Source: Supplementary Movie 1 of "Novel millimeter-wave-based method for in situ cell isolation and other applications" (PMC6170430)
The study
The authors build a microscope attachment that delivers 94 GHz millimeter waves (MMW) through a metal waveguide placed just below the bottom of a culture dish. Water absorbs the waves within a thin layer (penetration about 0.36 mm), while plastic and glass are transparent to them. The device is meant to heat a small spot of a cell culture.

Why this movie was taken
It is part of the basic description of the device. A suspension of RL cells (human B lymphoblasts, unlabelled) is imaged in transmitted light with a colour camera on an upright microscope, looking down on the dish. There is one panel. The dark specks are taken to be the suspended cells. The rectangular frame is taken to be the end face of the output waveguide; its opening is 2.54 × 1.27 mm. The dotted lines appear to be a 500 µm grid on the dish bottom. The printed label "MMW on" marks when radiation is applied. Frame interval and total duration are not stated.

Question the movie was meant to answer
Does applying MMW change anything in the cell suspension above the waveguide, and if so, where and how?

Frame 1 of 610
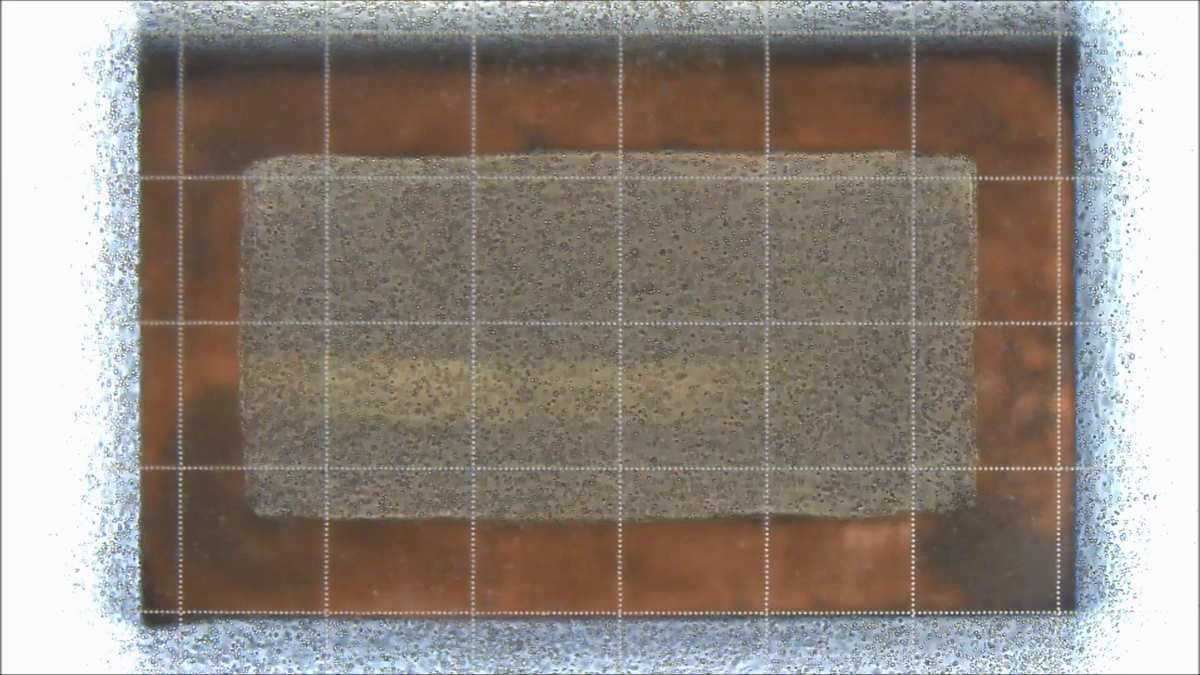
RL cells are B lymphoblasts that grow without attaching to a surface, so each one is a loose, round body of water, protein and nucleic acid, slightly denser than its medium. With no substrate grip to hold them, such cells normally sink slowly and go wherever the fluid carries them, which makes them tracers of flow as well as the biological target. The waveguide beneath the dish will deliver 94 GHz power that water absorbs mostly within the lowest few hundred micrometres, where settling cells gather. The test is whether this heating moves or alters the cells. Warmed medium could become buoyant and drag cells along within seconds, whereas heat-shock responses or death would take longer and would be hard to read without a label.

For now the suspension appears unheated, as no "MMW on" label is shown. Cells lie singly or in small clumps, spread fairly evenly over the waveguide opening with no cleared zone or central pile. Sharp, bright-centred cells sit among blurred ones, so they probably occupy several depths and have not all settled. Cells also lie outside the waveguide; their apparent absence over its metal walls is probably poor contrast there. One frame cannot show whether the medium is still.

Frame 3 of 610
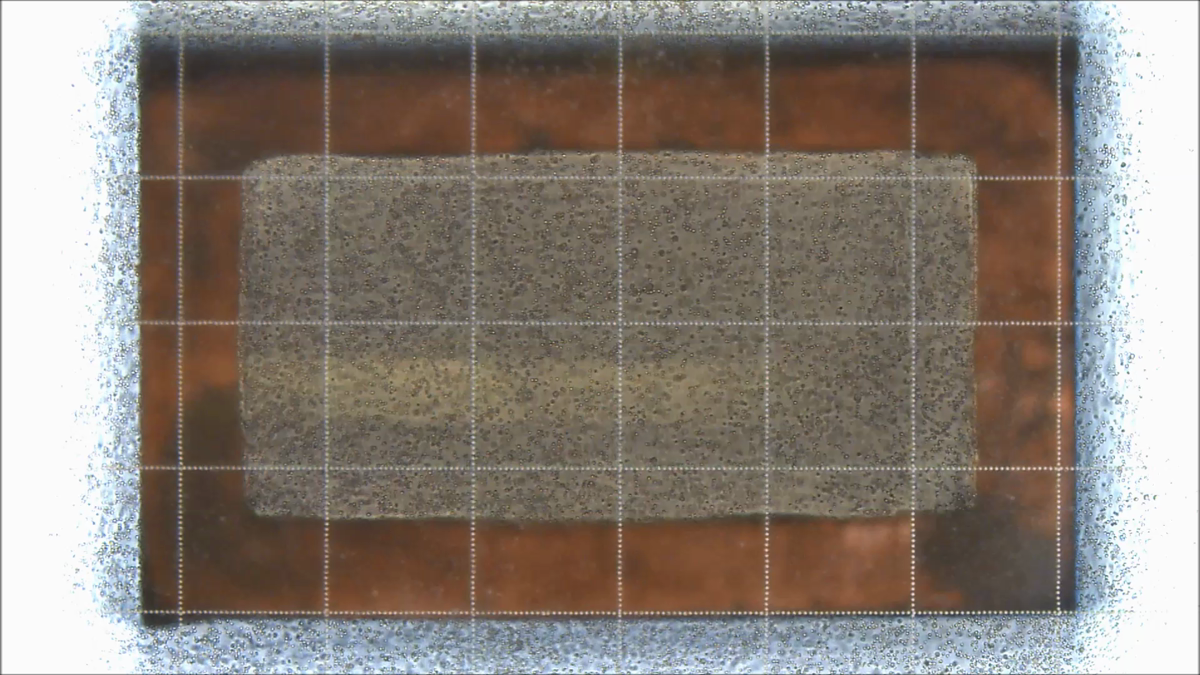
The lymphoblasts remain in their unheated baseline state. There is still no "MMW on" label, and they stay spread across the waveguide opening as single cells and small clumps, with no cleared zone, ring or pile-up. Beside the waveguide, a small isolated pair keeps essentially the same place against the grid, so at least those cells are not being carried along by a fast current. In the crowded areas individual cells cannot be matched reliably between the two moments, and slow drift or settling there remains possible.

Many cells over the opening look a little crisper, but two frames is probably too short for them to have sunk into focus, so this is more likely an imaging difference than a change in the cells. The even spread gives a reference against which flow driven by local heating should stand out.

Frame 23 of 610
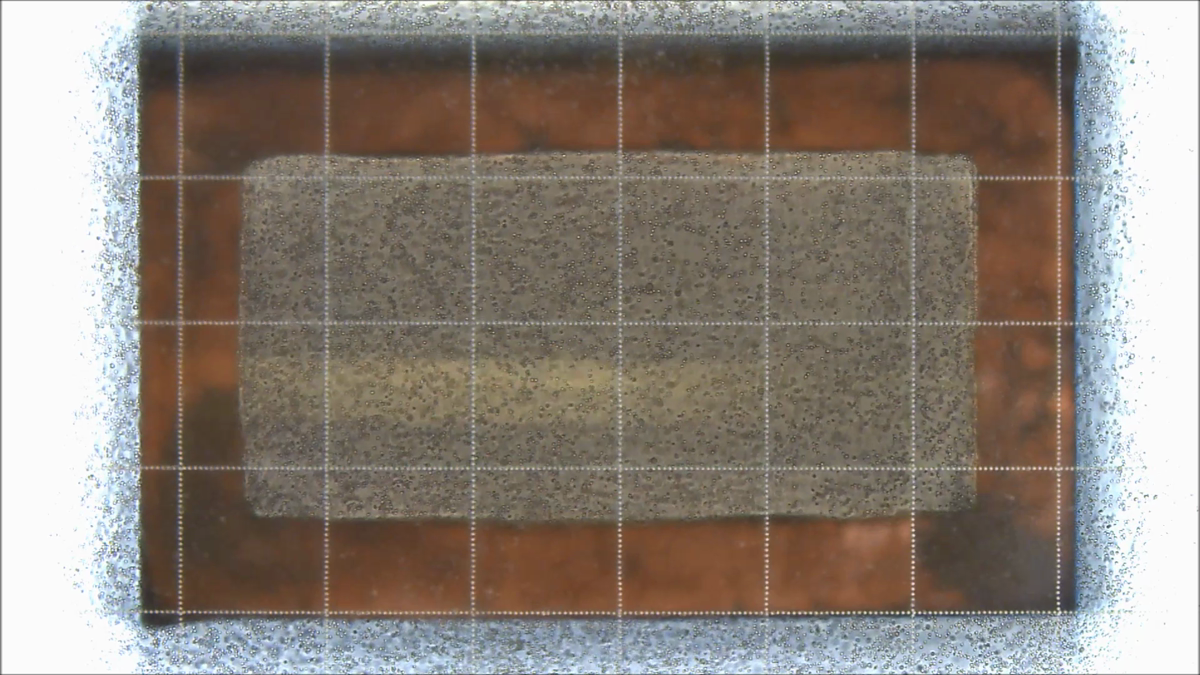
The lymphoblasts are still unheated, with no "MMW on" label, but their medium is already moving. The darker, softly focused cells drift together, diagonally toward one corner of the waveguide opening, by about 25 µm over this interval. The direction is the same across the whole opening and over the dish beyond the metal walls, so the fluid is shifting as a body. Leftover currents from pipetting, evaporation or room-temperature gradients could do this.

Many sharp, bright-centred cells, including a short row near the centre, keep their places against the grid meanwhile. The suspension therefore holds two populations before any heating: cells probably resting on the dish, where fluid moves least, and cells suspended above them that report the flow. The drift neither clears nor gathers cells, because all loose cells move alike. Movement alone will not mark a heating response; a change in direction, speed or pattern tied to the opening would.

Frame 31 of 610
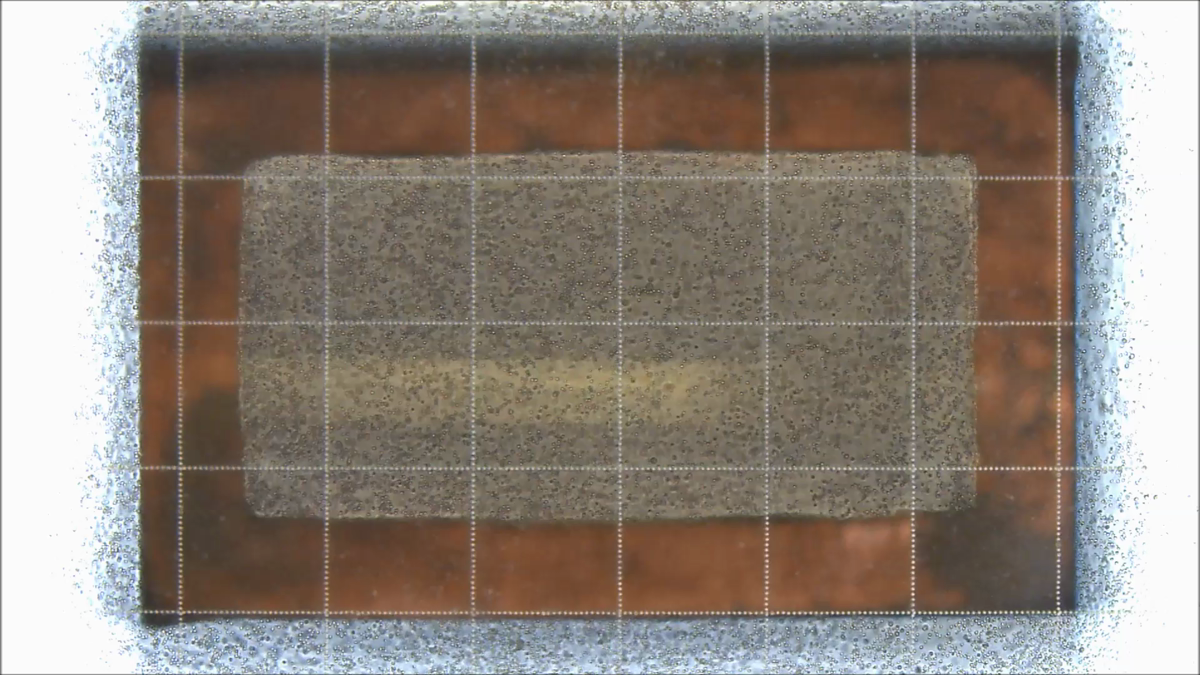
The lymphoblasts are still in the unheated state: there is no "MMW on" label, and they stay evenly spread over the waveguide opening, with no cleared zone, ring or pile-up. The slow shared drift of the softly focused cells continues in the same direction, adding about 10 µm in this short interval, while many sharp, bright-centred cells stay where they are.

Because cells entering a region replace those leaving it, the drift changes the fine pattern without changing the density. Single cells show no swelling, bursting or clumping, so nothing here suggests that the cells themselves are active; unattached lymphoblasts are passengers in the fluid. Some changes in sharpness may come from video compression. A heating response will need to break this uniform drift, be shared by many cells and be tied to the opening.

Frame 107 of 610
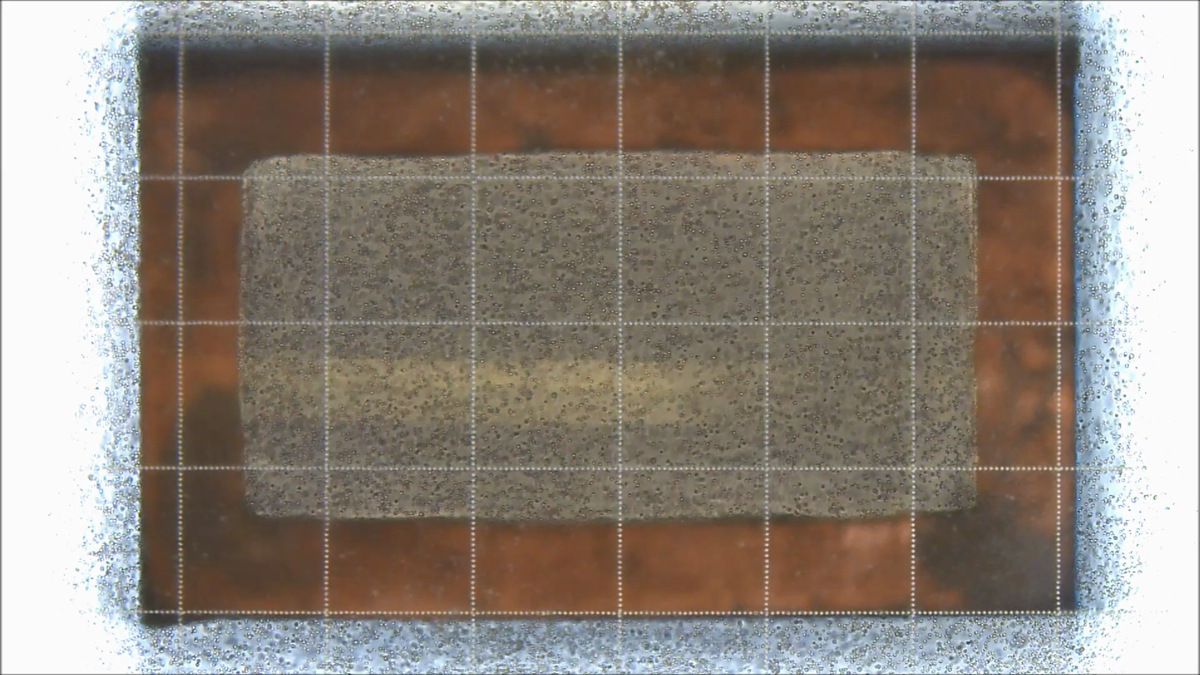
The lymphoblasts are still unheated, with no "MMW on" label, and the population has not reorganised: cells cover the waveguide opening at about the same density, with no cleared zone, ring, central pile or streaming front. Single cells remain small and round, with no visible swelling or bursting.

The fine arrangement does change, and the steady drift explains it. Softly focused cells keep moving together toward the same corner, by roughly 0.1 mm over this interval, so the local pattern is replaced by cells arriving from the other side. The same drift runs over the dish beyond the waveguide, which ties it to the whole medium and not to the device. Some sharp, bright-centred cells, including the row near the centre, still hold their places, as expected for cells on or close to the dish. A uniform current of this kind carries cells in and out equally, so clearing or accumulation under irradiation would stand out from it.

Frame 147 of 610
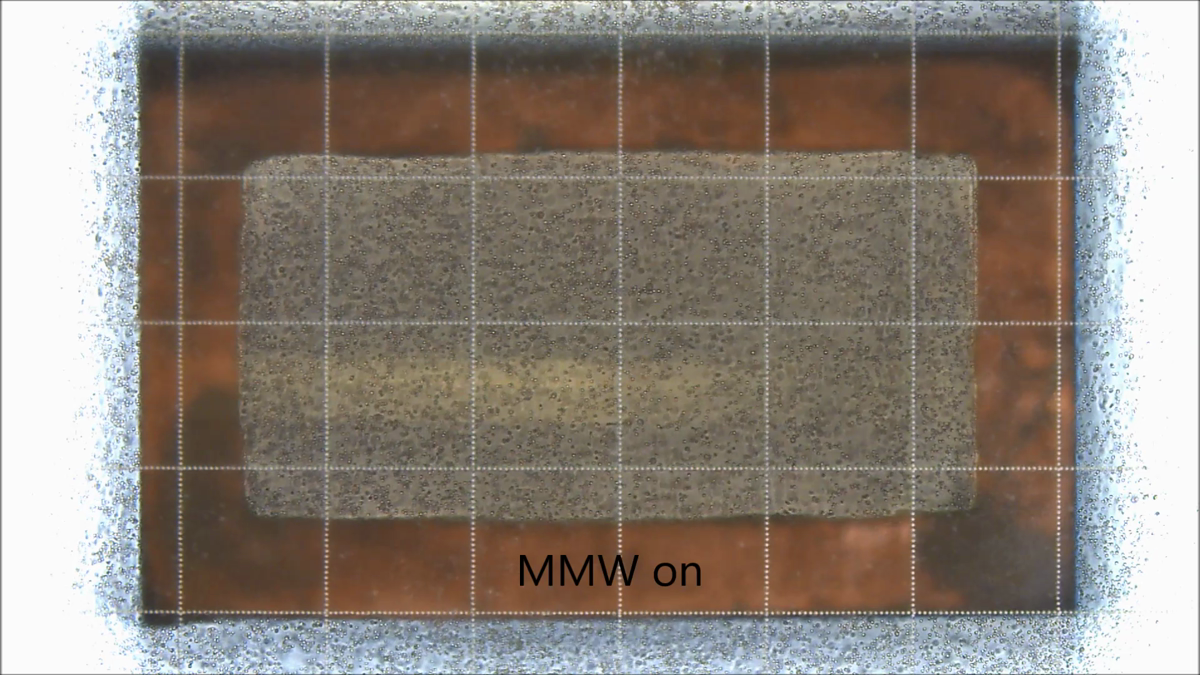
Irradiation has just begun, with "MMW on" appearing only at the end of this interval, and the lymphoblasts show no response yet. They still cover the waveguide opening at about the same density, with no cleared zone, ring, pile-up or streaming toward or away from the centre. Single cells stay small and round. The softly focused cells keep drifting together toward the same corner right up to the label, so this uniform current is the unheated baseline.

Water in the lowest layer should already be absorbing power. A cell this small equilibrates with its surrounding medium within milliseconds, so the cells over the opening are probably warming even though they look unchanged. Moving them takes longer: the medium must first build a temperature difference large enough for buoyant flow to drag unattached cells. Heat needs roughly a second to spread through a layer about 0.36 mm thick. The missing response therefore says only that exposure has been brief, not that the cells or medium are unaffected.

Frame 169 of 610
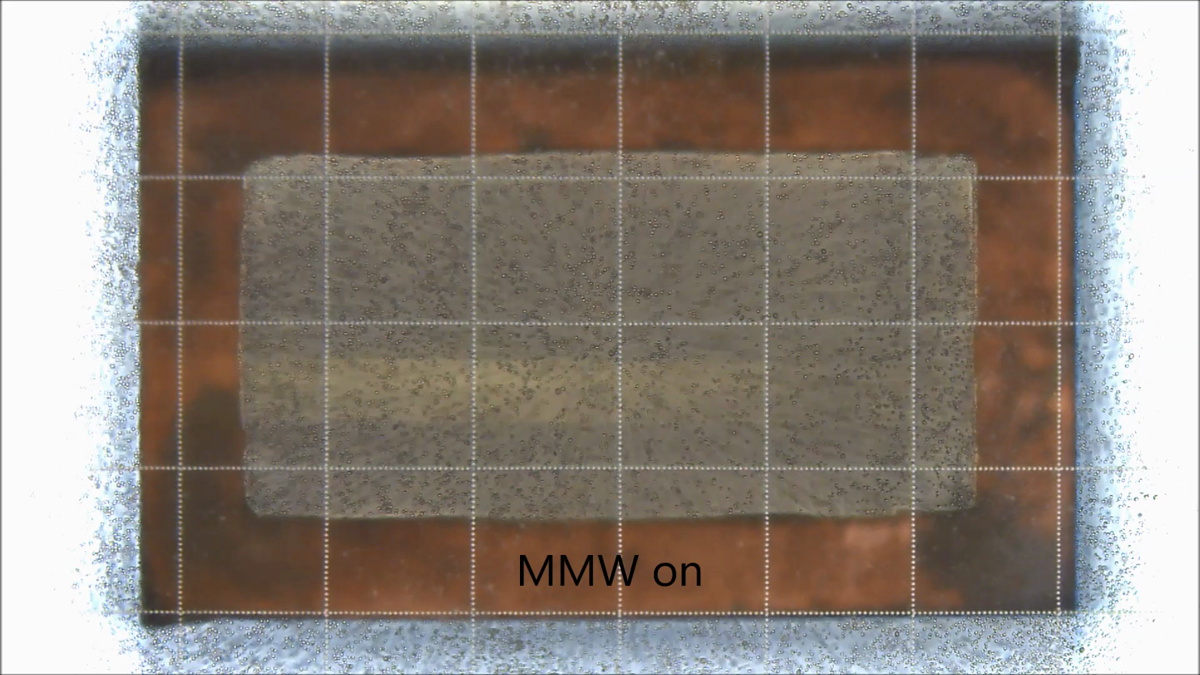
The lymphoblasts now respond to irradiation: the uniform drift breaks up within about ten frames of the label, and faster flow carries off cells that are free to move. Darker, softly focused cells blur away across the opening, least toward one short wall, and by the end many of those left form short streaks fanning out from the middle. The same loss follows slightly later over the dish beyond the metal walls, so the flow probably reaches past the heated opening within this interval. The bare metal keeps its texture, which argues against a general loss of image detail.

Many sharp, bright-centred cells, including the short row near the centre, keep their places against the grid. This rules out a simple focus shift and supports cells resting on the dish below others in moving fluid. Probably the heated bottom water rises, drawing cooler medium inward and lifting cells out of focus, though the streaks do not yet give direction. Lysis is unlikely to explain the loss, because cells far from the opening fade too. Compression may exaggerate it by smoothing moving cells.

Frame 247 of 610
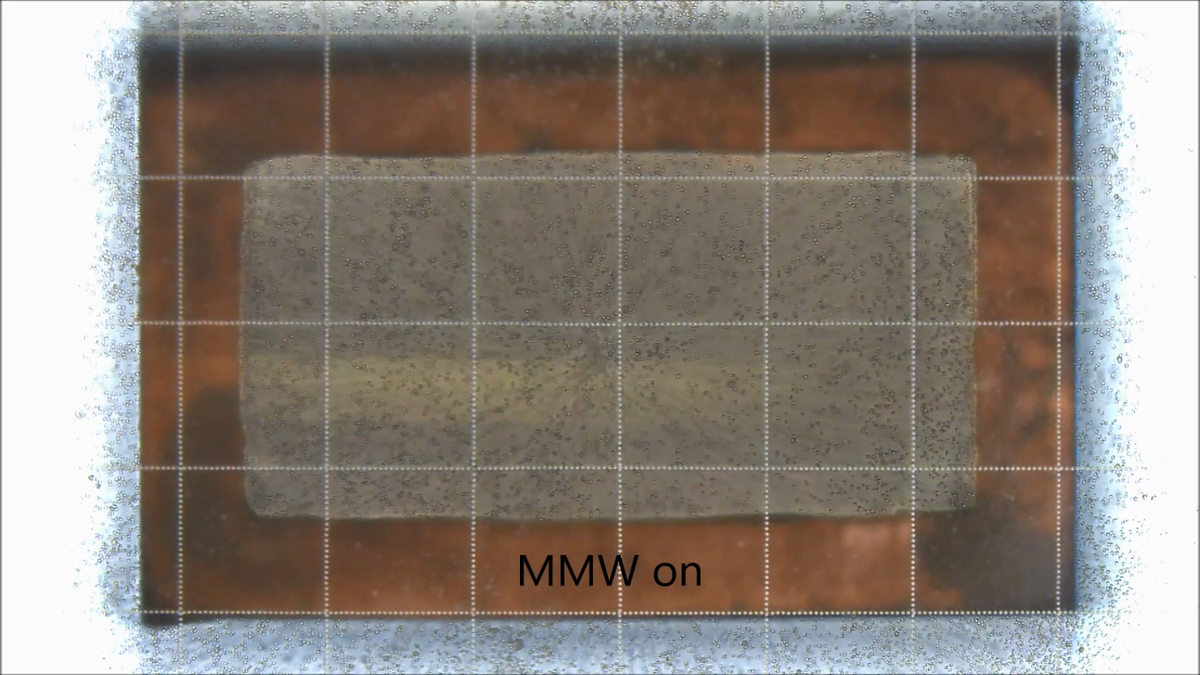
The heated medium has organised into a steady convection cell that draws lymphoblasts toward the middle of the opening. Direction can now be read from slow, resolvable cells: across nearly the whole opening those that move creep toward one point near its centre, typically about 10 µm per ten frames. Over the dish beyond all four metal walls the slow movement is inward too, so the flow recruits cells that are not above the waveguide. The streaks of faster cells sharpen into a radial pattern meeting at the same point, where a dark, soft-edged patch of cells forms by the end. In other locally heated fluids, particles near the substrate move toward the heat source, turn upward and leave higher up (PMC7644619), which would fit.

The short row of bright-centred cells near the centre contracts into a clump and then breaks up, so some cells at the dish are dragged loose. Others, including a clump close to the meeting point, stay put, probably because they adhere weakly. The cells that can be resolved remain round, with no visible lysis, so this is transport rather than damage, though lost viability would not show here.

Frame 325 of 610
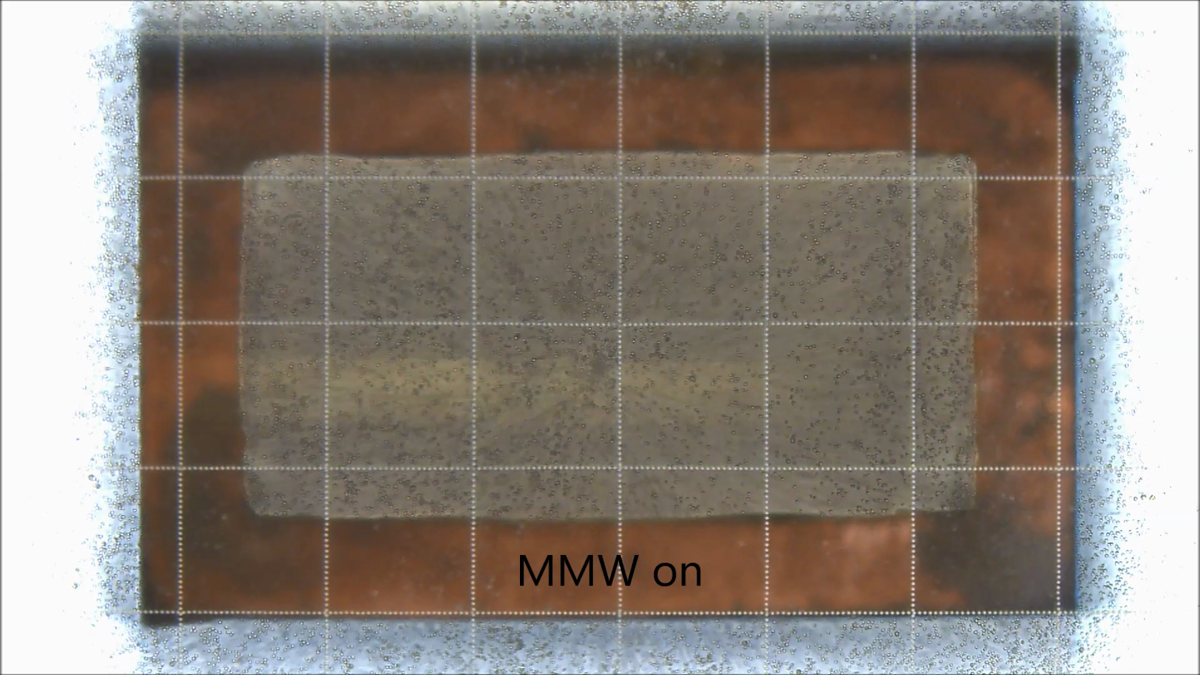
The convection cell keeps running, drawing loose lymphoblasts from the opening and the surrounding dish toward a fixed meeting point near the centre. Slow cells still move inward on all sides, including beyond the metal walls, and the streaks of faster cells converge on the same place. The small knot of dark, soft-edged cells there darkens and holds its position against the grid, although its members cannot be followed individually. Between this point and one long wall, the loose bright-centred group becomes sparser, so cells near the bottom are joining the inflow gradually.

The knot does not grow into a broad pile even though cells keep arriving. The simplest explanation is turnover: cells come in along the bottom, then rise out of focus in the warm column, although this top-down view cannot show the ascent. Near one short wall, sharp cells remain more numerous; some hold their places while others creep inward past them, so the fluid moves there too and attachment or depth probably decides who leaves. No swelling or bursting is visible.

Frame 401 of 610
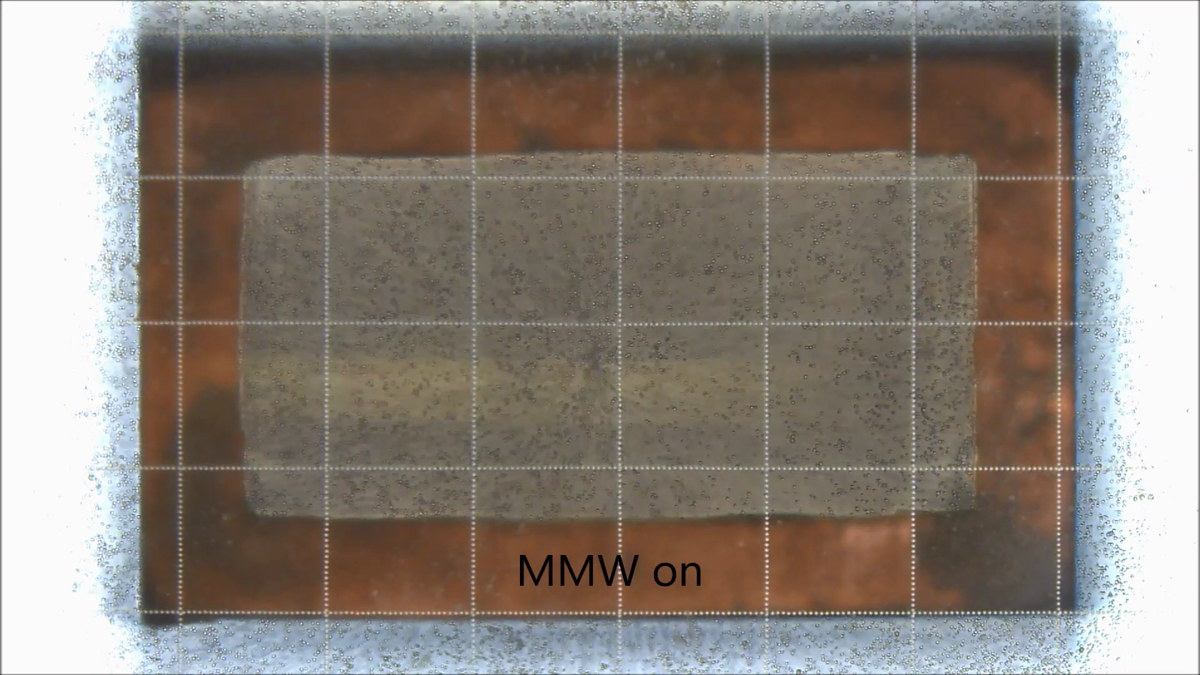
The convection cell persists under continued irradiation, still carrying loose lymphoblasts toward the same meeting point near the centre of the opening. Slow cells keep moving inward from every side, including the long axis and the dish beyond the waveguide. The dark knot fluctuates in contrast but stays distinct, without growing into a broad pile. That supports turnover, with cells arriving along the bottom and probably leaving in a rising column.

The faster stream looks less evenly radial than the slow one: soft, crowded streaks lie mainly along the short axis, on both sides of the knot, while their exact course shifts. A heated band across the opening is an unlikely cause, because in the authors' film-melting movie the upright device melts a nearly round spot, about half a millimetre wide, near the centre of the opening. Uneven supply of cells is more likely. Many cells farther out remain sharp and round, some fixed and some creeping inward, with no visible lysis; their heat stress cannot be judged.

